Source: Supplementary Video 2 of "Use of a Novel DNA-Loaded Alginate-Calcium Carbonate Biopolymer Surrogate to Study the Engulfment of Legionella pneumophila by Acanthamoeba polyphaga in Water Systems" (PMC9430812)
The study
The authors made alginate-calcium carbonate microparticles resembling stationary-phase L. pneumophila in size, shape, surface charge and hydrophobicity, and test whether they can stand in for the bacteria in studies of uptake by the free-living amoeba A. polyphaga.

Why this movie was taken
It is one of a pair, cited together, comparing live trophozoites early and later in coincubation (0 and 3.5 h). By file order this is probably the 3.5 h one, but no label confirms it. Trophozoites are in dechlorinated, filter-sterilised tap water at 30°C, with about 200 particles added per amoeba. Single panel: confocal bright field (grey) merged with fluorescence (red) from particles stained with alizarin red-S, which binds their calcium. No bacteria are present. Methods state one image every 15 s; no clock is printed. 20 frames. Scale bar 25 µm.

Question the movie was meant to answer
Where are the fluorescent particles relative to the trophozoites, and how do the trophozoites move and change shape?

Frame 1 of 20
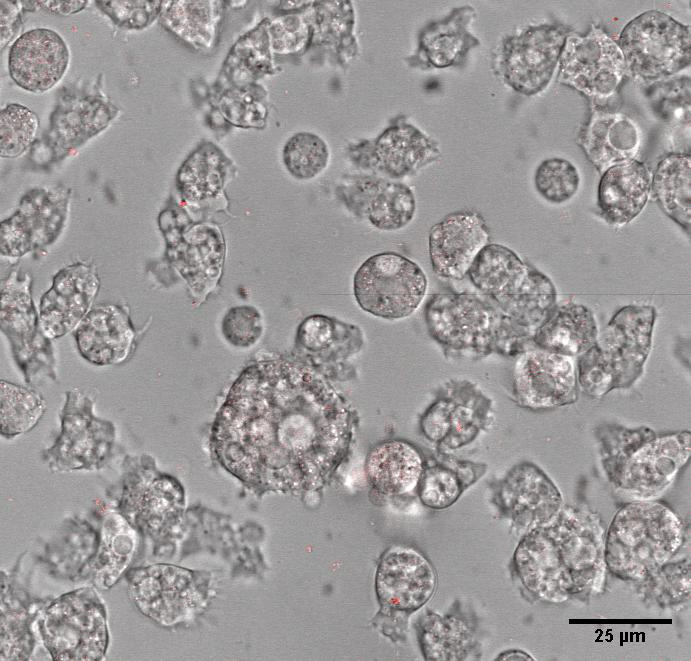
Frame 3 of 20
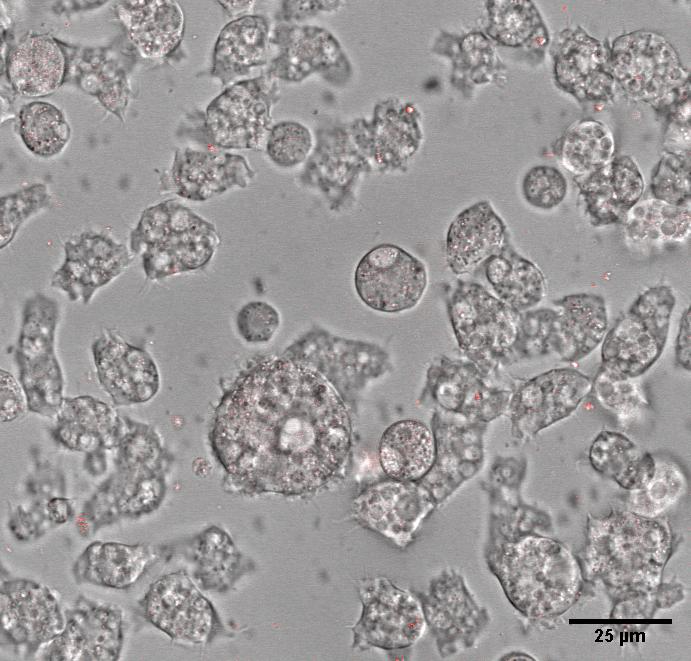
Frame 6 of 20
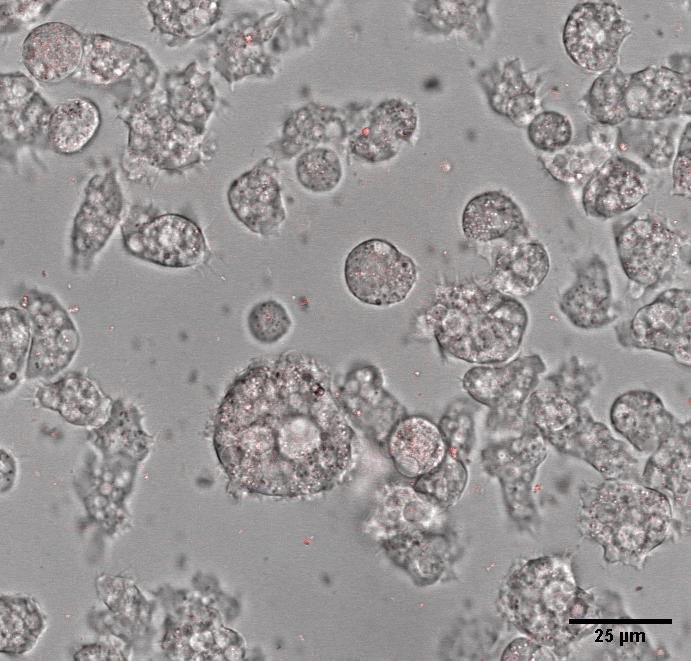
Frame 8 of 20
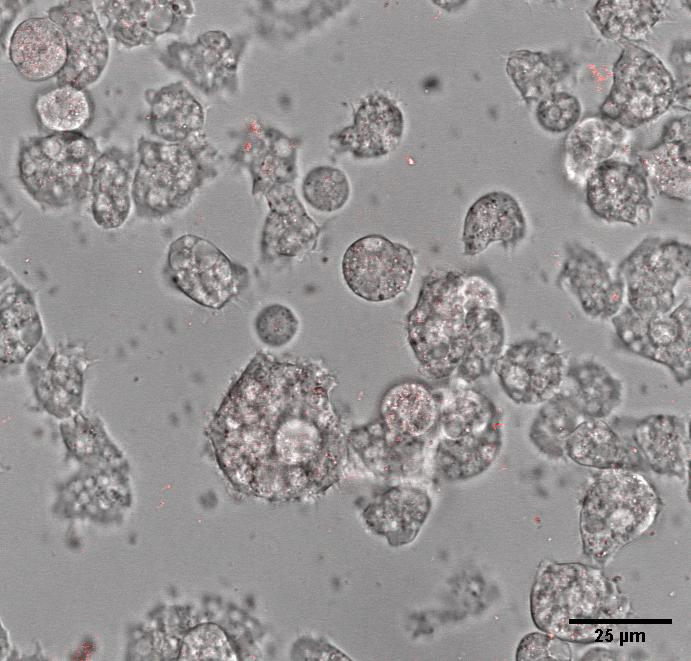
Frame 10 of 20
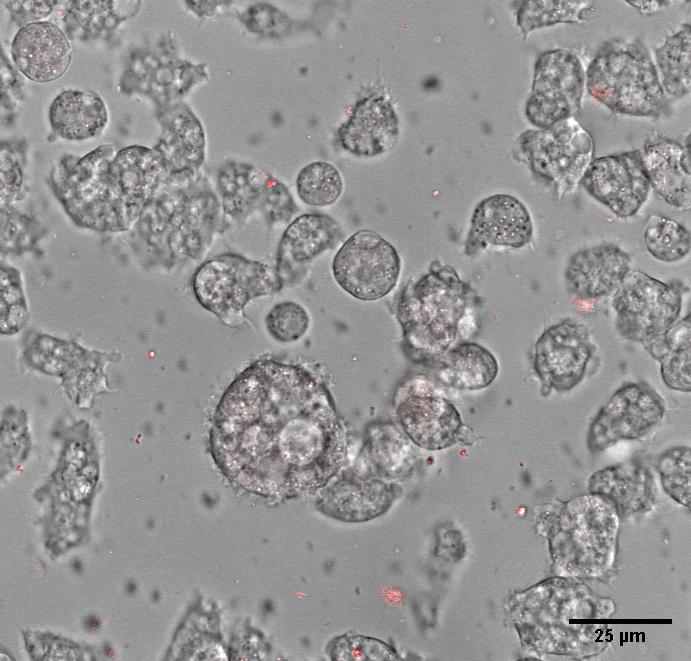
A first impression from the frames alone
A smooth rounded cell loses and refills a clear edge pocket at near-equal intervals. Seen: a clear lens at the margin is lost between frames 3-4, 10-11 and 17-18, seven frames apart each time, or about 1:45 at the stated 15 s rate. It regrows gradually in between. Known: contractile vacuoles expel osmotic water, and dechlorinated tap water is strongly dilute for this cell. Inference: a cell that looks inert and cyst-like is still osmoregulating, so rounding here need not mean encystment or death. Neighbours partly hide the second refill, and the sphere shifts during the third.

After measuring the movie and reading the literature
A rounded amoeba still seems to pump water
A smooth, round amoeba that looks dormant loses and refills a clear pocket at its edge, very probably its water-expelling vacuole at work, which suggests that it is alive but cannot tell us whether it is about to form a cyst.

Amoebae in dilute water take in water by osmosis and expel it with a contractile vacuole. Is a smooth, round, apparently inert cell in this movie doing that? No marker, depth series or osmotic test exists for this file, so the organelle and the expulsion of water are inferred; what can be checked is the filling and loss of a pocket.

One of the three reported losses passes controls. In frames 1-3 a bright pocket of about 19-20 µm² lies under the upper margin. In frame 4 it is nearly gone, and in frames 5-9 it grows in every frame to about 12 µm². The opposite edge shows nothing comparable, outline sharpness does not fall at the loss, and the cell's shoulder keeps its angle. Some details cut the other way: the outline changes between frames 3 and 4, the pocket returns about 20 degrees away, and roll out of the plane is untested.

The other two losses are visible but weaker. From frame 10 neighbours crowd the cell and it lifts; the second loss lies somewhere between 10 and 13. The third, between 17 and 18, is conspicuous, but the cell was overlapped in frame 14 and moved 11 µm before frame 15. The intervals are 7-9 and 5-7 frames. Seven and seven is allowed, not shown, and the second refill looks faster than the first.

A second rounded cell, judged by eye, loses its pocket in frame 5, has it again in 10-14 and shows it smaller in 15-16. That makes 2 of 8 rounded cells looked at. Three others here and three in two other movies showed no cycle, though they were only viewed, some in cropped or skipped frames. The giant cell's vacuole only grows. Nothing general about rounded cells follows.

The paper does not mention contractile vacuoles. Figure 1 shows this same cell with its pocket at 3.5 h, unremarked, which identifies the movie. The process is known: Acanthamoeba vacuoles periodically expel water, and Dictyostelium vacuoles in water last on average 101-118 s, near the timing here.

So I put contractile-vacuole cycling at about 88% for the named cell. It suggests a living cell that is unlikely to be a mature cyst. It does not separate resting from early encystment, because a working vacuole could persist into that stage. The first reader's caution is reasonable but untested. Faster imaging through depth, added sucrose and a cyst-wall stain would settle it.

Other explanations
1. Out-of-plane roll or focal drift of a permanent pocket: about 5% for the first event (sharpness and shoulder hold, and it regrows from small; but the shape changes at the loss and roll is untested); about 25% for the second, where the cell lifts and is overlapped.
2. Endocytic cup or dent made by a neighbour: about 5%. For: frames 11-12 and 16-17 look like a notch beside another cell. Against: enclosed by a rim in frames 10 and 15; no neighbour touches that edge in frames 1-8.
3. Food-vacuole emptying: about 2%. No red particle clump is seen in or leaving the pocket.
4. Cell identity swap in frames 13-14: about 15%; removes the third event only.
5. Dying cell swelling: about 2%; would not be expected to reset.
Rivals 1, 2 and 4 can each apply to a single event, so these figures do not sum with the main one.

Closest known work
Nearest: PMC10100856 (passages read). A. castellanii contractile vacuoles, large and clear, periodically collect water and expel it; time-lapse of expulsion. Same: genus, organelle, behaviour. Left as new: two rounded, surrogate-exposed A. polyphaga in tap water showing the cycle.
PMC7262877 (passages read): Dictyostelium in water, single vacuoles persist on average 101 and 118 s in two lines. Same: timescale. Differs: organism.
PMC10100661 (passages read): A. castellanii largest bead-free vacuole taken as contractile; seen until just before bursting in mimivirus infection. Differs: no cycle timing.
PMC8552732 (passages read): A. castellanii rounding by time-lapse; no contractile vacuole in the passages returned.
PMC4070682 (passages read): Colpoda pulsation during excystment, slowed by sucrose. Differs: ciliate, leaving the cyst.
PMC13731103 (not opened; abstract opening): Vorticella vacuole cycling on leaving the cyst.
Older physiology and electron microscopy of the Acanthamoeba vacuole was not found by my ten searches, so the rounded-cell case may already be in print.

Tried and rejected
Threshold area over all frames: valid in 1-9 only; the opposite-edge control reaches 560 px in frame 13, so later values were discarded for hand ellipses, which have no independent control. Exact seven-frame period: rejected, since the second loss is only bracketed to 10-13. Giant cell as another cycling example: went against; its bright vacuole enlarges and moves to the edge with no discharge through frame 20. Two small spheres and the large top-left sphere in the main movie: no cycling pocket seen, by eye; the top-left one is cropped. s0002 rounded cell: only small vacuoles, no clear cycle over 16 frames. s0004, two round cells, frames 40-70: no large clear pocket, every second frame only. s0005: sampled only. s0002 frame 17 is black. No z, marker or osmotic test is possible on these files.

